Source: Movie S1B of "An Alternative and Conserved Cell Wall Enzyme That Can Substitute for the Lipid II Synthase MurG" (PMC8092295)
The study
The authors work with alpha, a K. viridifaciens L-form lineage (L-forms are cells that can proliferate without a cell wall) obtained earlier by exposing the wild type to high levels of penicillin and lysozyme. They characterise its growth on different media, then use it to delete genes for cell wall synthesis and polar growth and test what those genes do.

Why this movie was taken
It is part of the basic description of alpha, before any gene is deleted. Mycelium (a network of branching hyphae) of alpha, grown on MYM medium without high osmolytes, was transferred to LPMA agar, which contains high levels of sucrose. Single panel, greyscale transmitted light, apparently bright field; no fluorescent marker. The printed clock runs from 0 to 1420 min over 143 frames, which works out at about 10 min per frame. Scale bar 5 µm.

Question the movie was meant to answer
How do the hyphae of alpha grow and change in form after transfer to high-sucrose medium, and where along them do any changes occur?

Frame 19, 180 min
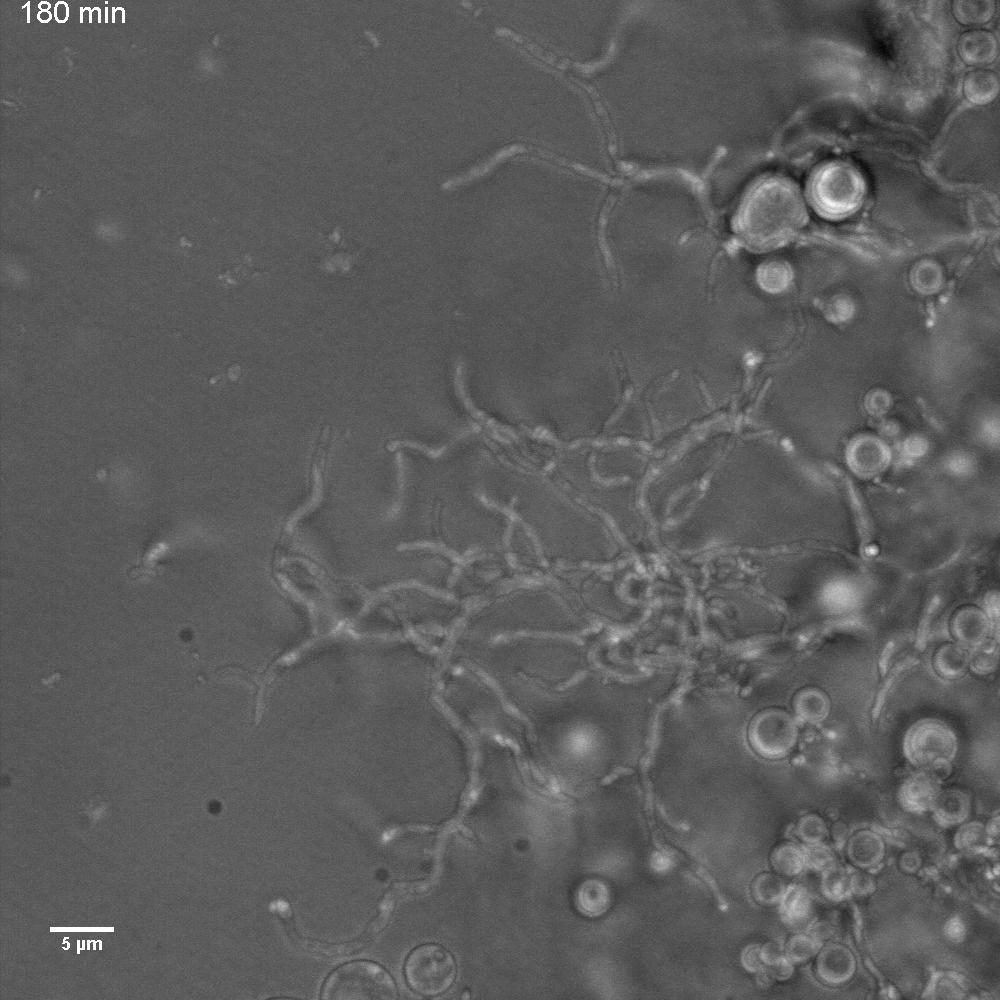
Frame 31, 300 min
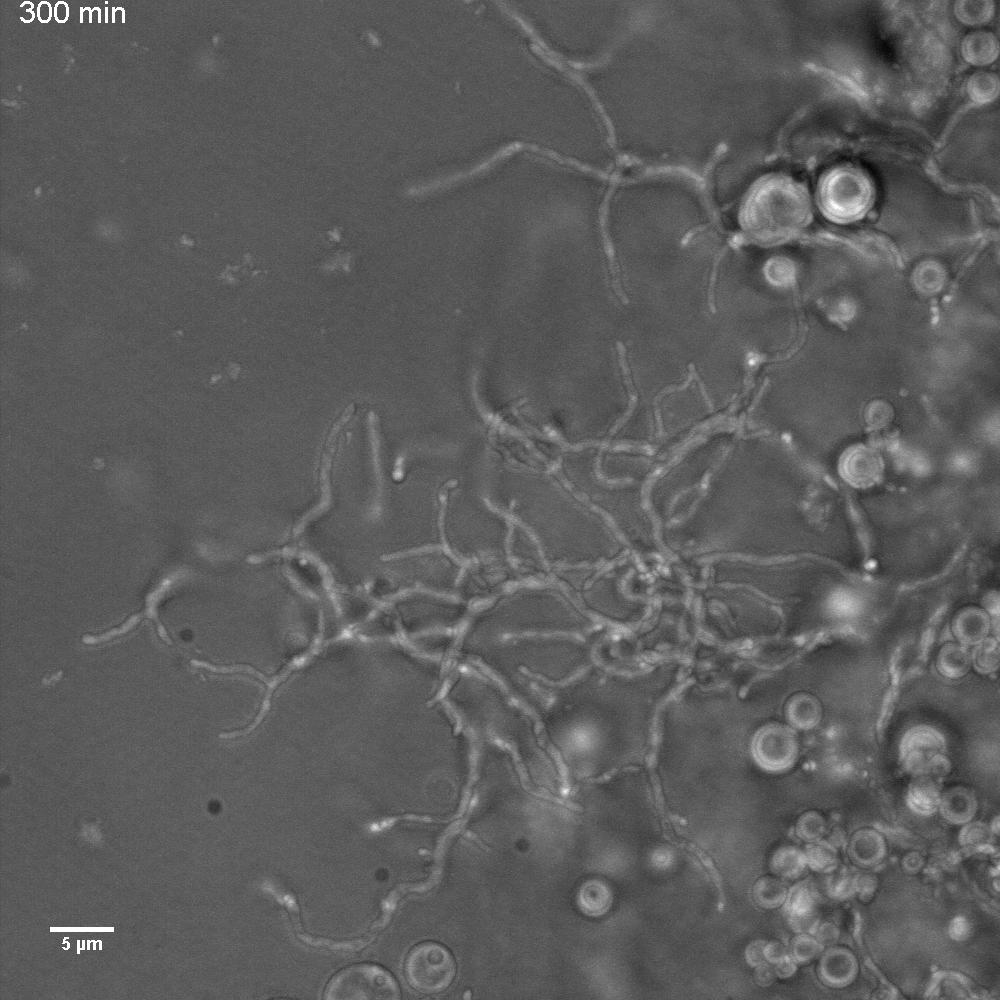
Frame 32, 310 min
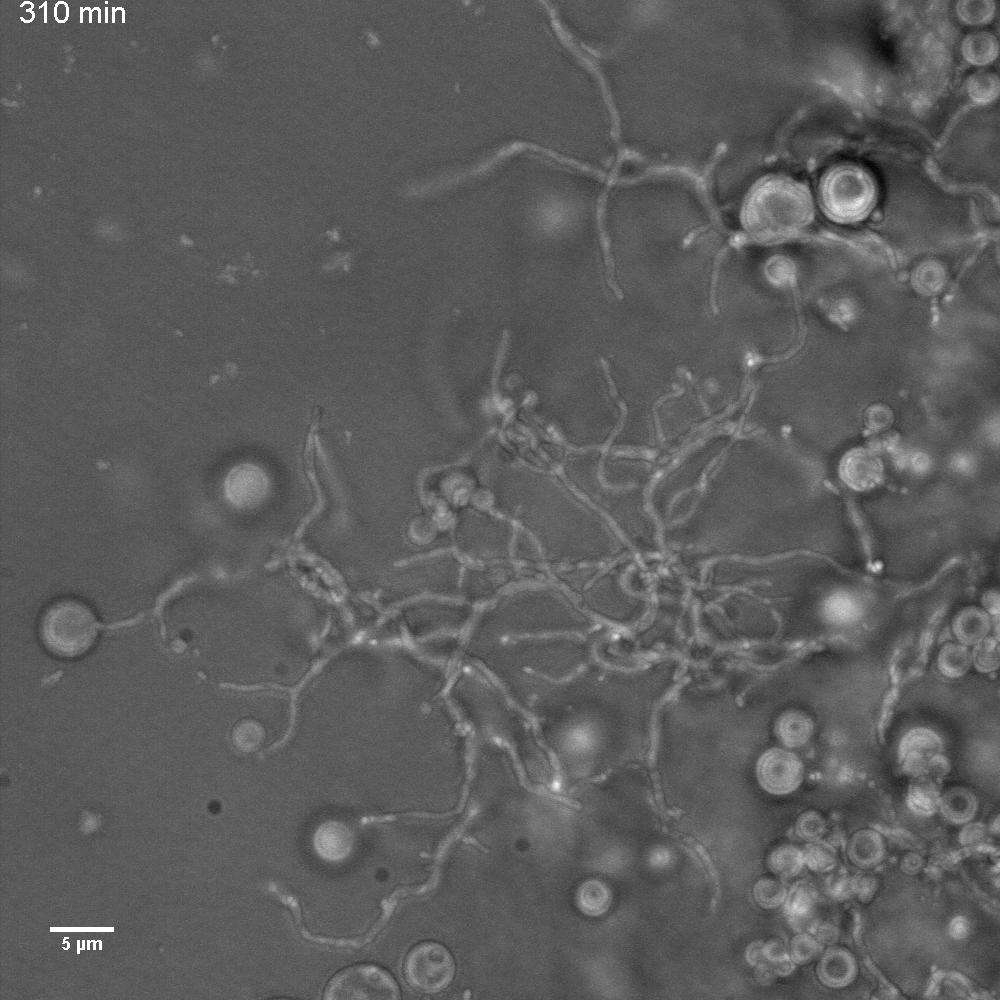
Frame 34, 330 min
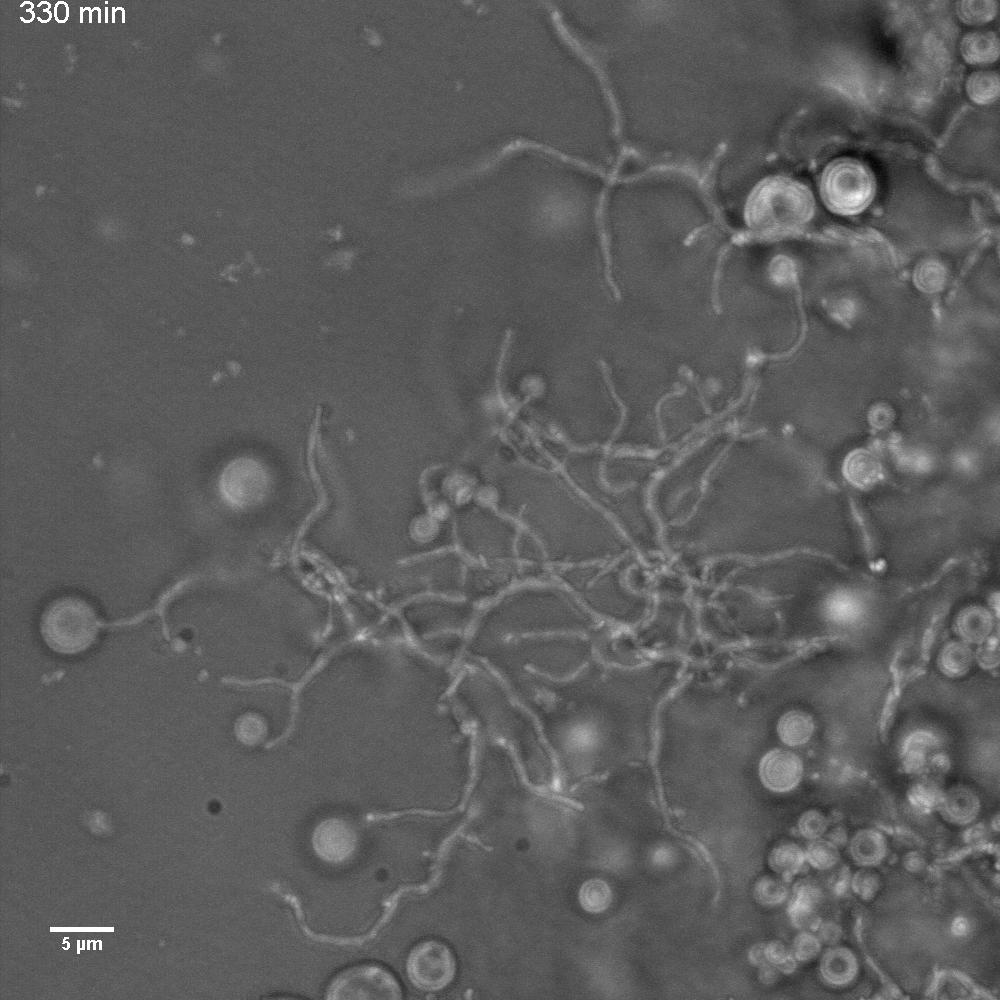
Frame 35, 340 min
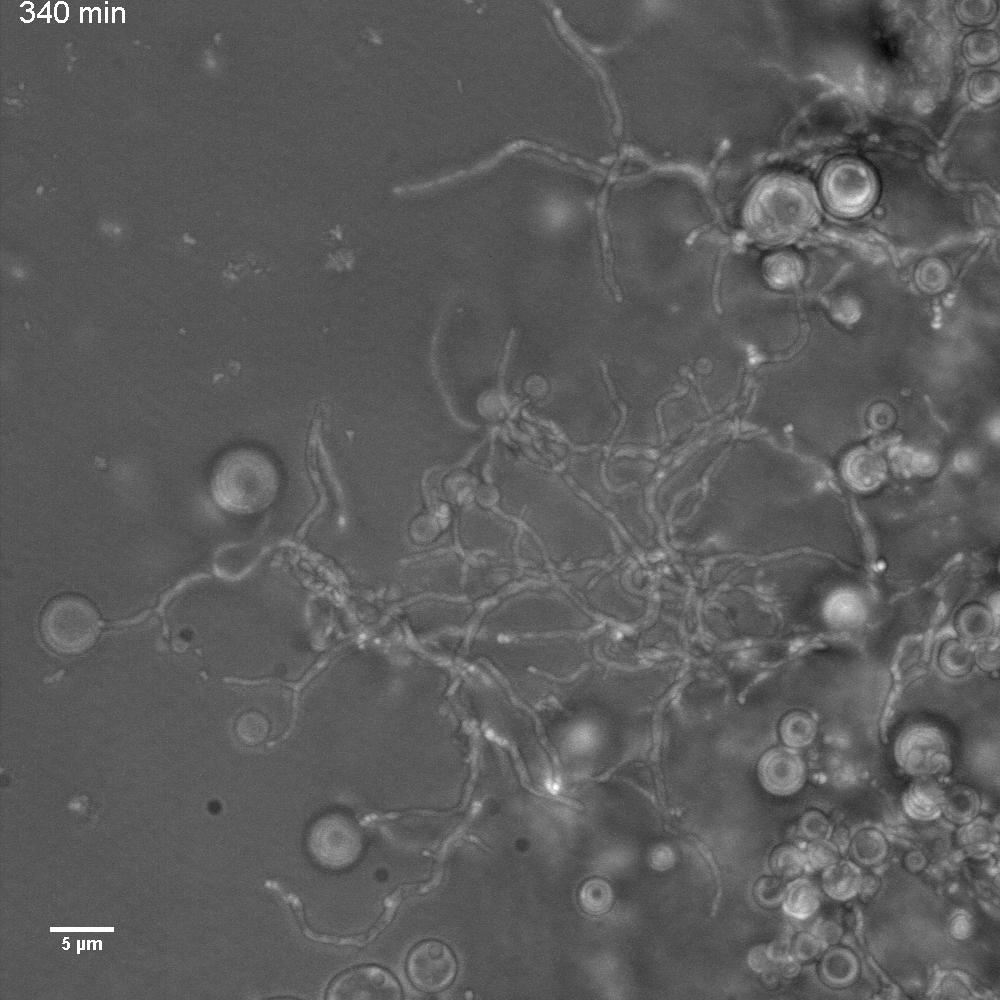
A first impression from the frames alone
Released spheres hold far more volume than their visible parent tips, and need relatively less membrane than volume. Seen: the far-left sphere is about 4.5 µm wide on a hypha about 1 µm wide within 10 min. Geometry for a sphere and a cylinder: its volume equals about 60 µm of such hypha, but its surface equals only about 20 µm of hyphal membrane. Other spheres formed at the same time, yet most tubes remained visible. Inference: long-range cytoplasmic flow alone may not pay for this. Rapid water entry diluting the cytoplasm, with membrane drawn from the tube, could fit better. Diameters are approximate and focus-dependent.

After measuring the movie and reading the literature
Burst-out cells outsize the tips that made them
Within 10 minutes several wall-less cells appear at tips of one bacterial mycelium, the best-measured holding about as much volume as 53-61 µm of hypha, while hyphae on that side pull inward by a few per cent; the movie cannot tell whether squeezed-out cytoplasm alone fills them or water adds to it.

What the movie cannot show comes first: concentration, membrane flow and connectivity are invisible in bright field, and hyphal width changes with focus. The choice between cytoplasmic flow and water entry therefore stays open.

The event is clear. After five hours of growth in high sucrose, one mycelium has no spheres at these tips at 300 min and several at 310 min: four separate ones, a cluster of about five and a few small ones. One of the four separate spheres, at the far left, is both large and focused enough to size. At 4.3-4.5 µm it equals 53-61 µm of 1 µm hypha by volume and 18-20 µm by surface. The first reader's geometry is right. The low membrane need follows from sphere geometry and requires no special source.

The reader added that most tubes remained visible. They do, but many moved. Between 300 and 310 min, 14 of 21 landmarks on the left side moved over 0.3 µm towards the hub, against 0 of 18 in a quiet interval and 0 of 31 in the separate upper area. The median shortening was 2.4%, or 4.2% over two intervals. A single chord gave 9%, but that was an extreme. Motion was weak or absent elsewhere: top 1 of 7, lower left 0 of 3, lower 0 of 4, right 3 of 13, although top and lower left also released spheres. Recoil after pressure loss would fit; bending out of the plane is not excluded.

Does flow pay? If all 552 µm of traced hypha were one compartment, 23-56% of its volume would suffice. If only the 216 µm on the moving side contributed, 49-115% would be needed, more than the measured motion and uncertain 13-16% narrowing of the left tubes supply. At 1.2 µm width the demand is milder, at 0.8 µm harsher. Cross-walls and membrane barriers known from Streptomyces make distant supply doubtful. The reader's concern thus survives, but dilution is not demonstrated.

One well-measured free L-form stayed at 3.6-3.8 µm, against a general fall in osmolality; it says nothing about water entering newly freed cytoplasm. The far-left sphere was near final size at first sight, whereas the upper-left one grew from 4.7 to 6.7 µm over 100 min, so later growth differs between cells.

The paper reports tip extrusion and shows only first and last frames. Its nearest predecessor reports tip arrest, extrusion and rapid enlargement in the same species; turgor-filled blebs are known elsewhere. What may be new is the one-sided inward motion and the open volume balance, from one event. The authors' cytosolic eGFP strain, filmed through release, would decide.

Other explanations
1. Flow plus a substantial share of water or osmotic swelling in the freed cytoplasm (closest to the reader's view): about 40%, equal to flow alone. For: the moving-side volume deficit above; loss of wall restraint should allow some swelling (established physics); continued growth of 1 sphere. Against: the far-left sphere is near its final size when first seen; 1 well-measured free L-form does not swell, but this only argues against a fall in medium osmolality, not against swelling of newly freed cytoplasm.
2. Dilution as the main source: about 10%; no measurement of concentration exists in this movie. Bright-field contrast also fell in an old L-form, so it cannot serve.
3. Size artefact, drifting cells or other: about 10% in total. Strong for early upper-left and lower-right sizes; weak for far left.
4. For the inward motion only: out-of-plane bending instead of shortening, about 30%. A loop comes into focus by f35; only 2D is available. Stage drift is excluded by still debris and the upper area.

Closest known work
PMC6279842 (opened by keyword), nearest: K. viridifaciens under hyperosmotic stress arrests tip growth, then extrudes S-cells that rapidly increase in size and number; stressed hyphae stain for excess membrane. Same species and process. Left as possibly new: sudden multi-tip timing, inward motion behind the tips, and the unresolved volume balance; none seen in the passages read.
PMC9981463 (opened by keyword): Listeria/Enterococcus blebs through wall punctures filled with cytosol by turgor. Same mechanism; short cells, endolysin trigger.
PMC5680176 (opened by keyword): turgor expels contents of damaged Streptomyces hyphae; cross-walls confine loss. Concerns lysis.
PMC4990651 (opened by keyword): S. coelicolor membrane barriers about every 1 µm, against free long-range flow.
PMC7264237, PMC7582836 (abstracts only): protoplast enlargement with vacuoles, a rival for later growth.

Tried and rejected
My first draft claimed 9% shortening and that flow could pay. The systematic test reduced this to 2-4% on one side, and the sector budget no longer supports payment by the moving side alone; both claims are withdrawn.
Tube width: focus-confounded, also falls in a non-moving segment. Sphere brightness as dilution: rejected. L-form fit drifted; repeated in a check, where one of three still jumps. Small sphere after f36, trunk-bend chord at f32-34 and long-run upper chord: tracking lost. Hub-to-bend, steady at 29.0 µm through f29-40, later falls to 26.2 µm by f80, so that branch is spared only at the burst. Longer chords also jump with focus changes around f70-80; later release events were therefore not counted as repeats.

